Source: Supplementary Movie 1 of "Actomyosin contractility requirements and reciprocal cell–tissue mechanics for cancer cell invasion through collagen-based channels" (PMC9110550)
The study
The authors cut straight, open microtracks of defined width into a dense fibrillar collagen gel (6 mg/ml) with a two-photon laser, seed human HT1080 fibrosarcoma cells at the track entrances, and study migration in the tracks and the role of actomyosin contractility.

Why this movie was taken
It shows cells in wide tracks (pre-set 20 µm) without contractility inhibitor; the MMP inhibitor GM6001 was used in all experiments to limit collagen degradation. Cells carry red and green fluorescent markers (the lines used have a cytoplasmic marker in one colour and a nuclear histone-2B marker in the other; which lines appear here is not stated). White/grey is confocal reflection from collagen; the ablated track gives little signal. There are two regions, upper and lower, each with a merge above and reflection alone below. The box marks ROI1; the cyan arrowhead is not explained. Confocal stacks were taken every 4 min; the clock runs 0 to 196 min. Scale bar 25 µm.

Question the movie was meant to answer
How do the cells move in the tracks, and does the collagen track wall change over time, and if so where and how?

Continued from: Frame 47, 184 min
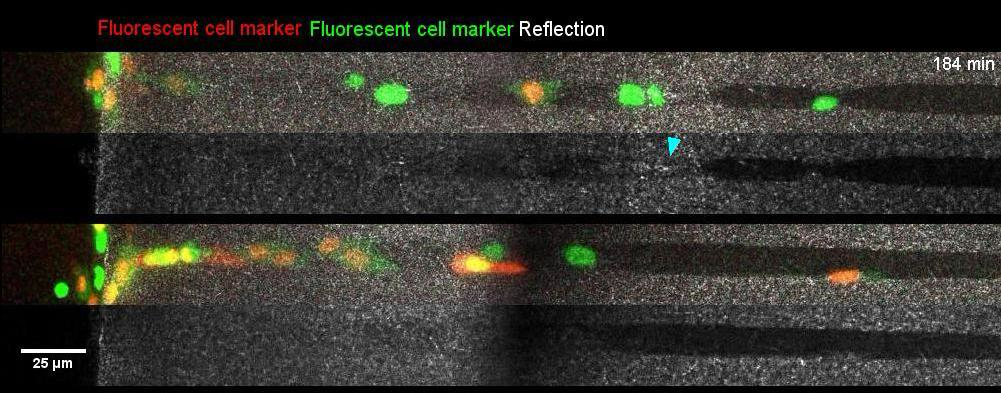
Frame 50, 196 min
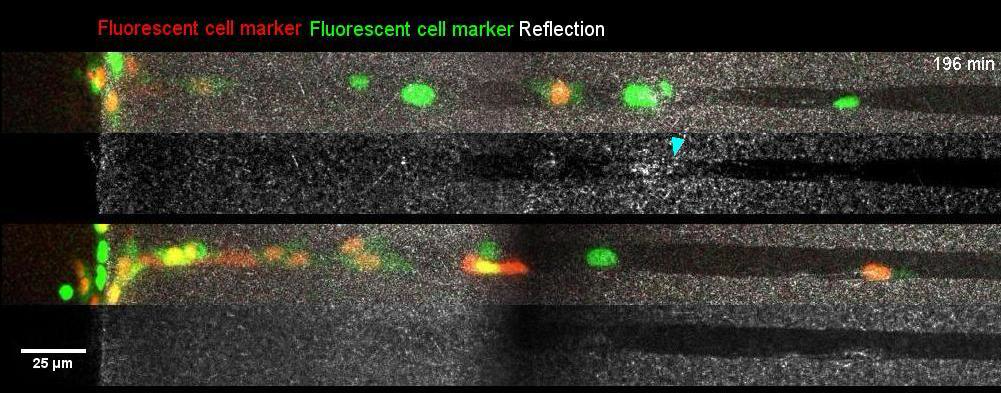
The wall keeps yielding locally where cells hold it. In the lower track, the running cell stays stalled until 188 min, then covers about 12 µm, mostly in the last 4 min at over 2 µm/min. Bright collagen rises beside its nucleus by 192 min, as movement resumes, and its process reaches ahead. Grip and movement return together here, but one restart cannot show which drives which. Its follower moves steadily, about 8 µm.

In the upper track, the leader advances about 9 µm and its re-formed waist moves with it, so the new grip persists. The second and third nuclei merge in projection, then separate as the second shifts about 4 µm toward one wall, while the third follows by 3–4 µm. The lumen ahead stays closed by gathered fibres; the stronger reflection at 196 min partly reflects changed display contrast. The next two cells gain about 10 µm each.

Overall, the walls deform through cycles of probable myosin-driven pulling and recoil. Recoil is nearly complete behind the lower leader, but the upper lumen stays about a quarter to a third narrower than before the leader passed and remains closed around crowded, slow cells; whether that is lasting remodelling or continued pulling is untested.

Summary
HT1080 cells advance along open tracks while apparently gripping the collagen and drawing the walls in; integrin adhesions and myosin II are the probable machinery, though neither is visible. At 0 min the lumen is already narrowed beside both leading cells, and each deformation travels with its cell. The lower leader changes from spindle to triangle, then grips both walls from 68–72 min, bridging the lumen with collagen until it leaves the field after 168 min. The upper leader covers roughly 105 µm in 196 min, dragging its pinch, releasing it at 160–164 min and gripping again by 184 min. The second upper cell carries its own closure from about 60 min, gathers brighter collagen from 92 min and nearly stalls after 132 min, as the third closes behind it. A lower follower, held up at 84–96 min, then runs, covering about 175 µm overall. Near the lower entrance a rounded cell divides inside the track (metaphase plate by 120 min, anaphase at 144 min). Lengths follow the scale bar, which makes the lumen about 11 µm wide; the pre-set 20 µm and a companion movie of the same region suggest true lengths and speeds are about 1.8 times larger.

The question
Largely answered for movement and place, not for mechanism. The cells move unevenly, mostly in single file, as one-wall crawlers or spanning both walls, and the walls clearly change. Collagen bends inward and brightens at the cell body, usually within a few micrometres of the nucleus, and in the upper track the walls begin to narrow about 20–25 µm ahead of the leader; sites far from cells keep their width. Behind the lower leader the lumen regains about 85–100% of its width. Behind the upper leader it regains only about two-thirds to three-quarters (8–9 of 12–12.7 µm), and stays so for tens of minutes, while around the crowded second and third cells it remains closed at 196 min. Collagen can keep part of a traction-induced deformation after the force is removed, even with MMPs inhibited (PMC5635002), so lasting remodelling is plausible; here the second cell may simply still be pulling. No contractility inhibitor was added and adhesions are unseen, so myosin dependence is not shown. Dim reflection near the entrances limits judgement there.

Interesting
1. Wall bending and speed are not simply linked. The running lower cell stalls and restarts together with its wall bump (176–192 min), but its largest bump accompanies a stall (72–104 min) and its long run at 112–124 min comes with little bending; over the whole record there is no significant correlation. Moderate confidence: one cell. A strong grip may both load and drive movement. Test by measuring wall displacement along and across the track against speed in many cells, with and without blebbistatin.

2. The second upper cell draws in collagen ahead while its nucleus barely advances (168–184 min), as followers bunch up. It may jam its own path. Moderate confidence in the closure, low in the cause. Test by labelling its cytoplasm and imaging after killing the cell, which separates stored tension from lasting remodelling.

3. The entrance half of the gel shifts 4–8 µm toward the far end, mostly after 108 min, while the far half moves less than about 1 µm except beside cells. Uniform drift of the whole field is therefore excluded, and cells may be compacting the gel. Low confidence, because much of the change falls at the dim band where two image fields may join, and it would inflate speeds near the entrance by a few micrometres in all. Test with embedded beads and cell-free gels.

